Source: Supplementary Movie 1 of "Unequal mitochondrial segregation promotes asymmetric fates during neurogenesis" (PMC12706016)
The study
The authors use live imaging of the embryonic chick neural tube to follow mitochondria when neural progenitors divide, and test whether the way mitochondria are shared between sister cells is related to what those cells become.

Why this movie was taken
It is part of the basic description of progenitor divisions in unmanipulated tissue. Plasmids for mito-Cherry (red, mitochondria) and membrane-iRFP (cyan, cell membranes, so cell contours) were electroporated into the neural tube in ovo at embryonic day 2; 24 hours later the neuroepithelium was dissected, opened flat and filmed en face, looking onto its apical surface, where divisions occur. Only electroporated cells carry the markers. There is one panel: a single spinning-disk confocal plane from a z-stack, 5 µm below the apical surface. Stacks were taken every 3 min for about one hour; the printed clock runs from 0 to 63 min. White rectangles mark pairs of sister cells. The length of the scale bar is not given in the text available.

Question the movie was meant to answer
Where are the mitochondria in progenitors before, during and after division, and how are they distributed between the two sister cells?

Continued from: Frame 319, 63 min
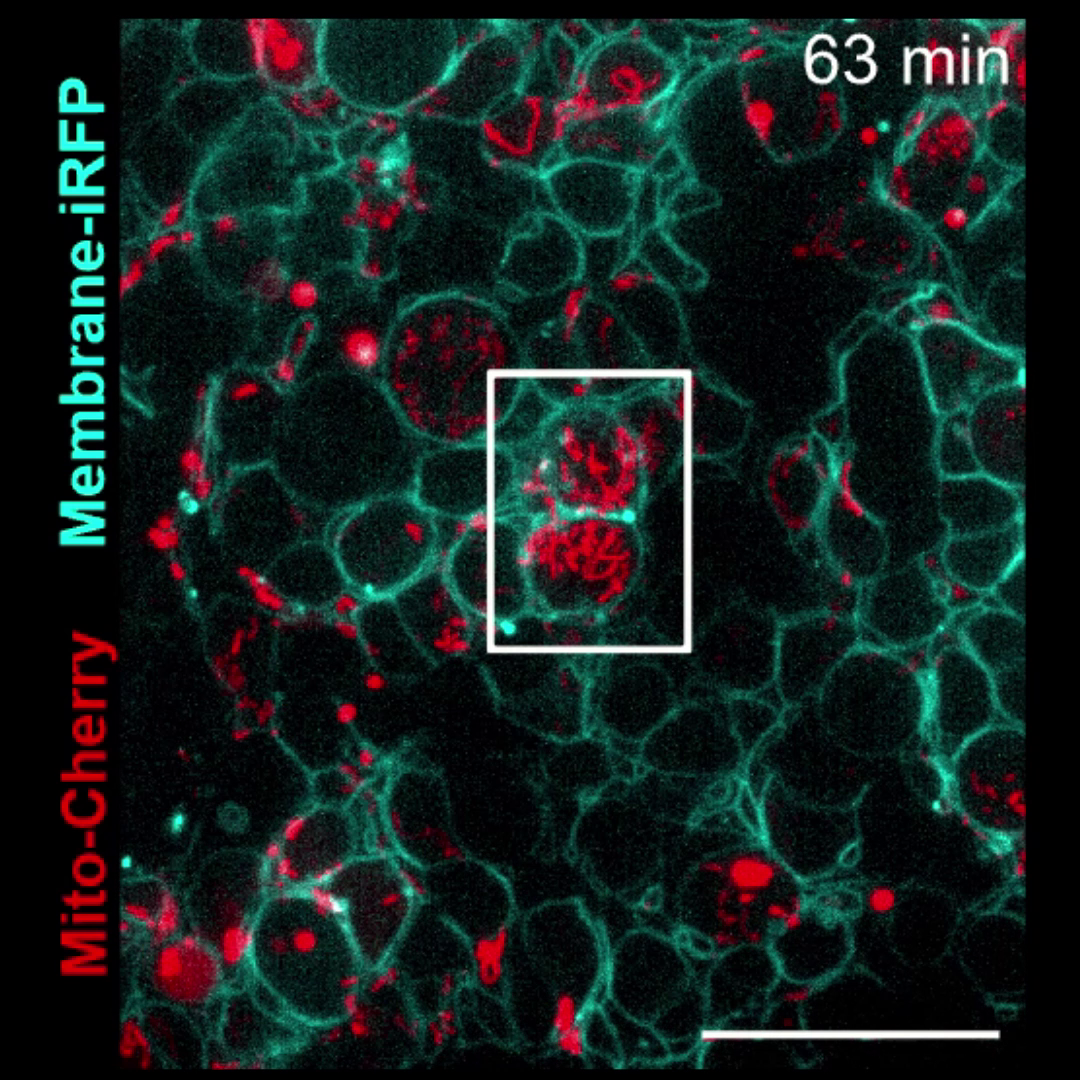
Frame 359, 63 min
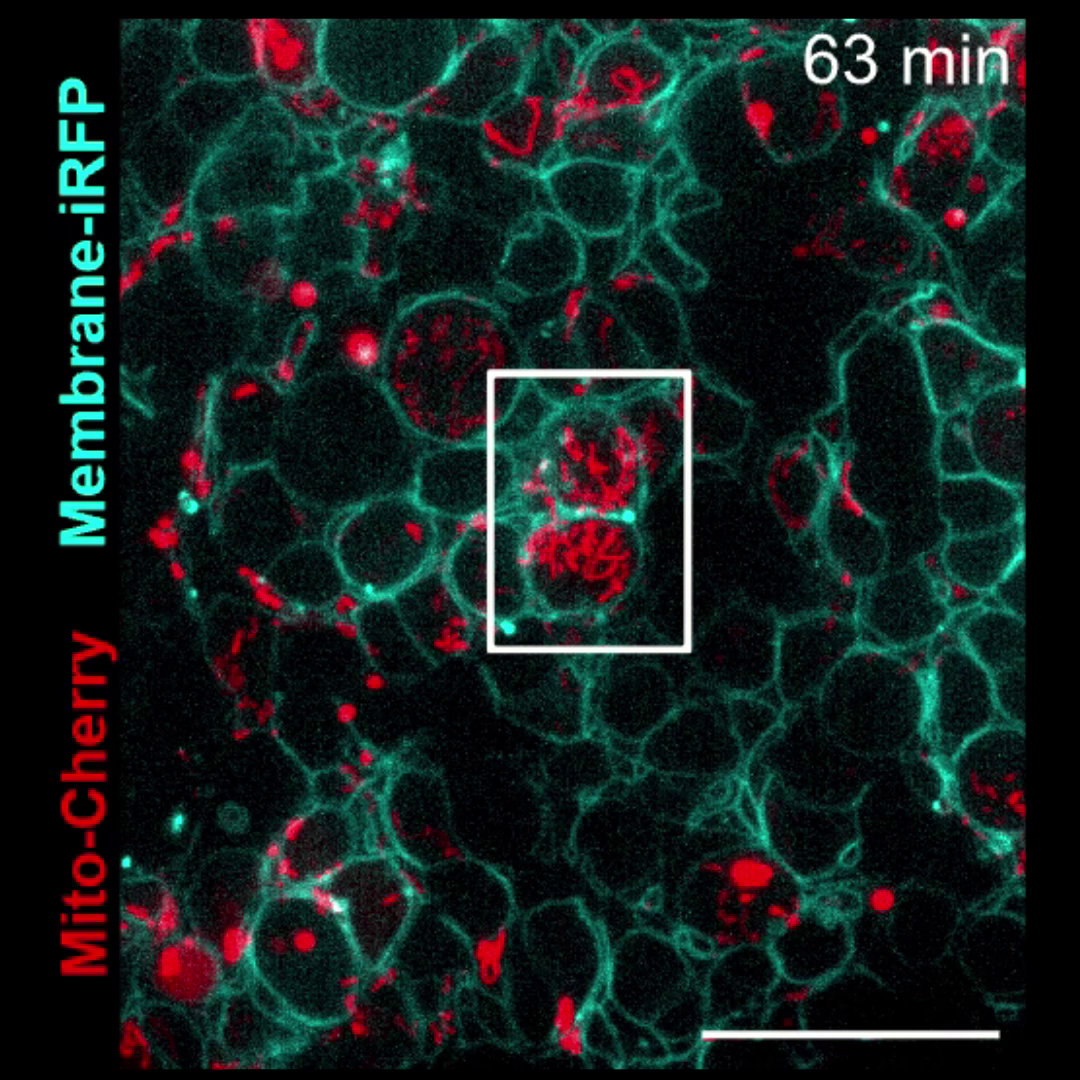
The tissue did not advance: the clock holds at 63 min, and every contour and mitochondrial pattern is unchanged, so this stillness says nothing about mitochondrial movement after cleavage.

The held view shows the boxed sisters just after separation. Membrane-iRFP is brightest along their shared boundary, probably because two freshly apposed membranes lie there. In both cells mito-Cherry threads come close to that boundary, and the lower sister's are more tightly packed, with a clearer zone at its far side. The still-round neighbour, by contrast, carries finer, dimmer fragments across its section, so mitochondrial form differs even between adjacent dividing cells, though expression level and section height may contribute.

Across the hour, the well-labelled divisions that could be followed left mitochondria in both sisters. Whether the shares are equal needs the full stack, and whether they relate to fate cannot be seen here, since no sister is followed to differentiation.

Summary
Neural progenitors divide just below the apical surface, and each sister must inherit mitochondria from its mother. Most cells that are not rounded hold mito-Cherry in strings or clumps, along slender processes or one side of the cell. In rounded progenitors mitochondria spread through the cytoplasm, often in a rim around a dim core where the spindle and chromosomes probably lie (3, 6, 21, 60 min). As the cell elongates, probably in anaphase, mitochondria fill the section. Cleavage follows within one or two 3-min intervals, leaving mitochondria on both sides. Boxed pairs appear at 9 min (top and mid-field; the latter boxed at 12 min), 51 min (lower left) and 63 min (mid-field; the clock reads 63 on two different stacks, so this is probably 66 min). Unboxed divisions include a weakly labelled mid-field cell (12 min), the cell below the first mid-field pair (24 min), the top-edge cell (27 min) and several nearly unlabelled ones (36, 45, 63 min). The last boxed cell had a round section from about 42 min, which widened steadily. In the lower-left sisters, mitochondria moved to the cell edges around dim centres within about 9 minutes, probably as nuclei re-formed. Stages are inferred from cell shape, as no DNA marker is present.

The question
The movie answers this partly. It shows location reasonably well: strings and clumps outside mitosis, a dispersed or rim-rich arrangement in round cells (0, 3, 6, 60 min), filling of the section around cleavage, and mitochondria in both new sisters (9, 12, 51, 63 min). Every well-labelled pair that could be followed received mitochondria on both sides, with no consistently empty sister. Whether the shares are equal remains open. At 63 min the lower sister's section holds about a third more signal at similar density. In the lower-left pair the two sections hold similar amounts at 51 and 57 min but the upper clearly more at 54 min, so one plane misleads; whole-stack volumes are needed. Sister fate is not shown.

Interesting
First, mitochondria leave the rim and fill the middle before cleavage in at least four cells (top, 3 to 6 min; weakly labelled mid-field, 6 to 9; left of mid-field, 21 to 24; mid-field, 60 to 63). In the weakly labelled pair they then face the new boundary (12 min). In HeLa cells mitochondria are likewise drawn to the equator after anaphase onset, along microtubules (PMC3749163); this may help supply both sisters. Confidence is fairly good for the pattern, as it recurs, but not for the mechanism; faster stacks with DNA and tubulin markers would test it.

Second, mitochondrial form differs between dividing cells: the 12-min pair has fine fragments, while the 51- and 63-min pairs have bent threads. Small round mitochondria were reported in fixed mitotic chick progenitors (PMC4447341), so the threads are the less expected form. Fission may vary between progenitors, or with expression level, light exposure or time in culture. The difference is clear but its cause is not; randomised filming start times and Drp1 inhibition, with network measurements in 3D, could separate these.

Third, compact mito-Cherry bodies stay undispersed through two divisions (by 15 min and at 18 to 24 min), and in the second, two bright bodies end up in one sister's section (30 to 39 min). They may be aggregates or damaged mitochondria inherited unevenly. Confidence is low, because the other sister's mass could lie deeper; full-stack tracking with lysosome, membrane-potential and independent mitochondrial markers would help.

